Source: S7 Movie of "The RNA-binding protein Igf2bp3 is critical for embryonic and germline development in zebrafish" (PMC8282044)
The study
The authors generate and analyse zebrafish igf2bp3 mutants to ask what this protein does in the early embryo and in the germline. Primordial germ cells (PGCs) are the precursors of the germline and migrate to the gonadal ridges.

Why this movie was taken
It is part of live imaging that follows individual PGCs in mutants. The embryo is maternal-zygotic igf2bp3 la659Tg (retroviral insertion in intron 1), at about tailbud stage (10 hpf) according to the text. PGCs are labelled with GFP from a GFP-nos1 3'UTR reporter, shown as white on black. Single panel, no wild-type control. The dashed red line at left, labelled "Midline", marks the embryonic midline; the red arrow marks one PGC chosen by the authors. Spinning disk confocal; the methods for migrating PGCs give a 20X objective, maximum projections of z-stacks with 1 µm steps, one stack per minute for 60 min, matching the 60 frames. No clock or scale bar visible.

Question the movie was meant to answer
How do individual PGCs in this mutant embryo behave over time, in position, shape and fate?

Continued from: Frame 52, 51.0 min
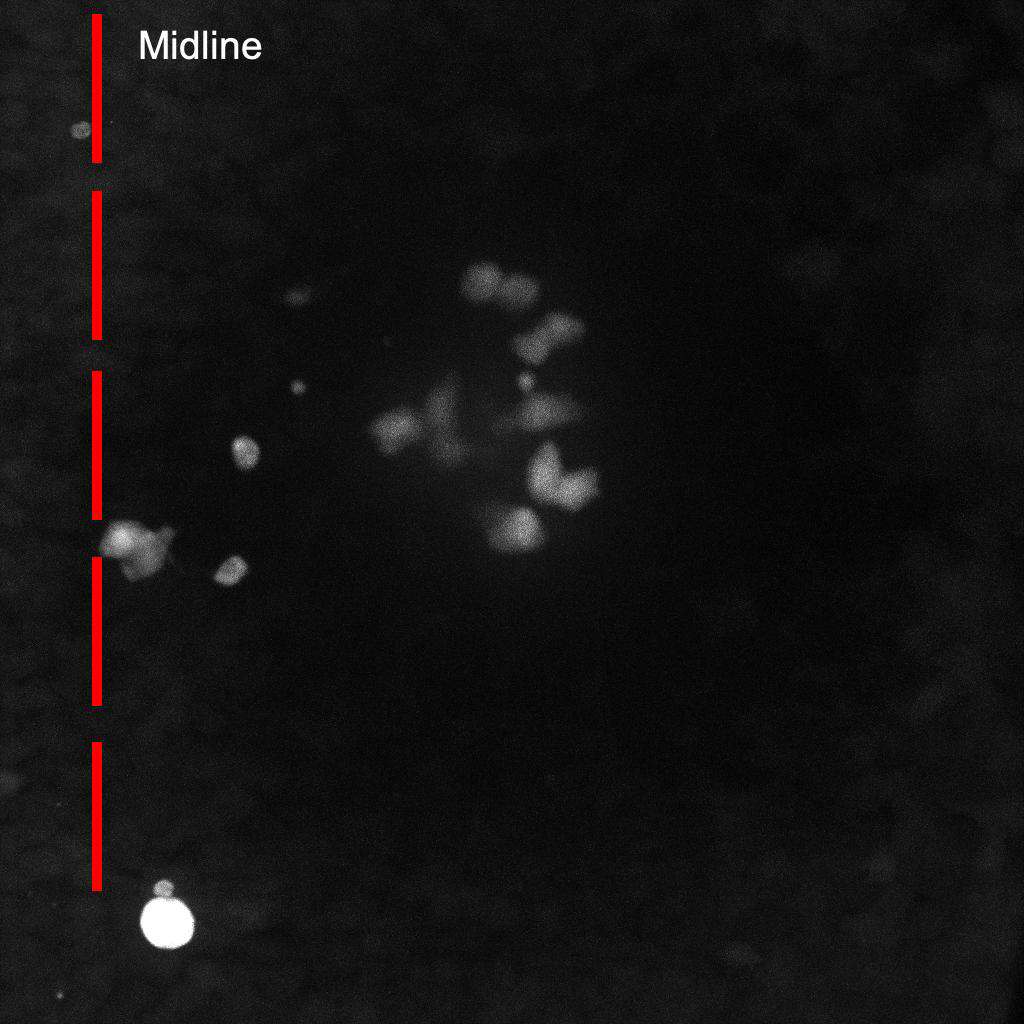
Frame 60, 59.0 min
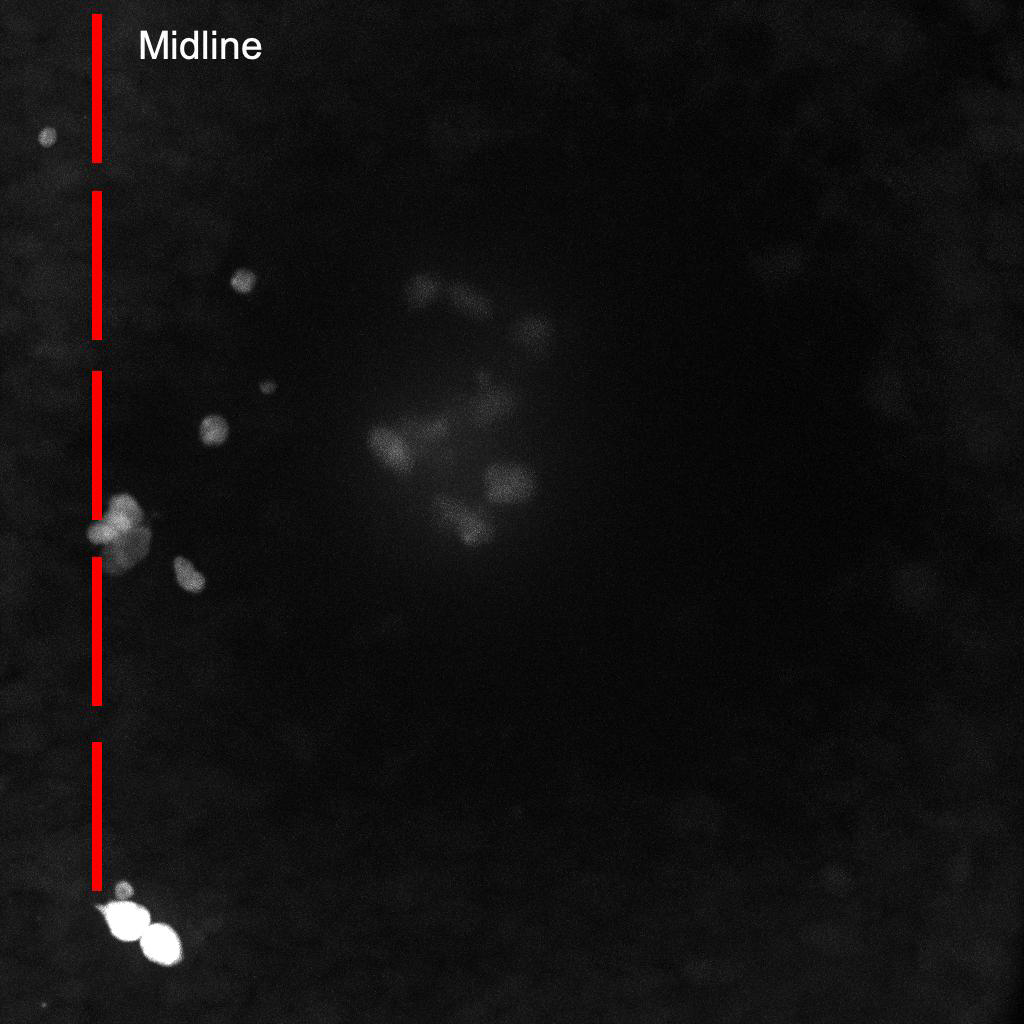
The distant bright PGC divides, the third division seen here. It stays nearly round until 52 min, lengthens slightly by 54 min and is two similar, touching daughters by 55 min, along an oblique axis. Its rounding, blebbing and smoothing since about 40 min were therefore at least partly preparation for mitosis. The small bud stays outside both daughters, so it is probably shed cytoplasm. By 59 min the daughter nearer the midline grows a fine point, suggesting that protrusive activity is returning.

The lobed dim body near the midline withdraws its trailing process and regroups into several lobes, without outpacing the drift; two overlapping cells remain possible. Small bodies, probably including the arrowed cell's remains, persist and change shape. One that was dim brightens about threefold between 51 and 54 min, so depth rather than degradation probably explains that dimness. The group keeps fading together, as expected if it is sinking out of range.

Over the hour, one PGC fragments while others move and divide; blaming Igf2bp3 loss needs a wild-type control.

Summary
Zebrafish PGCs migrate individually, probably by blebbing. In other work, Cxcl12a/Cxcr4b guides them, and the nos1 3'UTR keeps the GFP reporter stable in them. In this Igf2bp3-deficient embryo, about ten PGCs already lie together on one side of the midline at 0 min, with outliers and a few dim bodies nearer the midline. Many keep blebbing, elongating and changing direction. Tissue on both sides of the midline drifts the same way, by about one PGC diameter every 12 min on the group's side. This drift carries most cells toward the fixed line, so the cell that passes it by 12–15 min has gone little farther than its surroundings, before moving actively along it at 15–18 min. The distant cell clearly outpaces the drift at 18–34 min.

The dim arrowed PGC stretches and compacts, sheds a first piece by 5 min, breaks into unequal globules by 11–12 min and never reassembles. Its larger remnant stays deformable, and remnants later disperse.

Three rounded PGCs divide symmetrically, at about 22–24, 47–50 and 54–55 min. Daughters of the first division regain irregular, protrusive shapes from about 29 min. From about 43 min the group clearly fades together, probably through increasing depth or embryo rolling, perhaps with some bleaching, which leaves its final state unknown.

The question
The movie answers this partly. Individual mutant PGCs behave differently. The arrowed cell changes shape, moves little beyond the drift and fragments (0 versus 12 min), and its pieces persist afterwards. This fits apoptosis, but no death marker confirms it. Others remain whole and protrusive (12 and 34 min), and three divide (one pair at 24 min, another at 59 min). Shape and direction change within minutes, and much of the shared movement toward the midline is drift. Fate is unclear for cells that leave view or fade, and late remnants are only probably the arrowed cell's. With one embryo and no wild type, the movie cannot attribute the fragmentation or straggling to Igf2bp3 loss. In the study's wild-type movie of the same stage (S2) no comparable fragments are evident, whereas another mutant movie (S8) shows a scattered, fragmented PGC. This agrees with a mutant effect but gives no frequency.

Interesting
1. The first dividing PGC is already spherical at 0 min and divides only at 22–24 min; the second is round for about 15 min beforehand and the third for about 13 min. Mitosis may be slow, or rounding may begin before mitosis. The timing is clear, the cause uncertain. Histone and tubulin reporters in mutant and wild-type PGCs would distinguish these.

2. Low GFP does not by itself predict fragmentation: the dim PGC at the group's lower edge changes shape but stays coherent through at least 34 min. Dimness could reflect depth or reporter inheritance rather than failing germline identity. I am moderately confident. A ratio to a ubiquitous fluorophore, plus vasa, nos3 and dnd1 staining, would test this.

3. Globules move in bursts several times faster than the drift (31–43 min), up to about half a PGC diameter per minute, and one probably slips back against it while nearly vanishing (44–46 min). Small bodies remain sharp near the midline when the group is blurred (59 min). In younger zebrafish embryos, surface epithelial cells push apoptotic bodies with long protrusions, dispersing them without motility of their own (PMC13522565). That could happen here, or the pieces may retain contractility. The motion is fairly clear, its cause speculative. Membrane-labelled epithelium, an apoptosis sensor and three-dimensional tracking would test this.

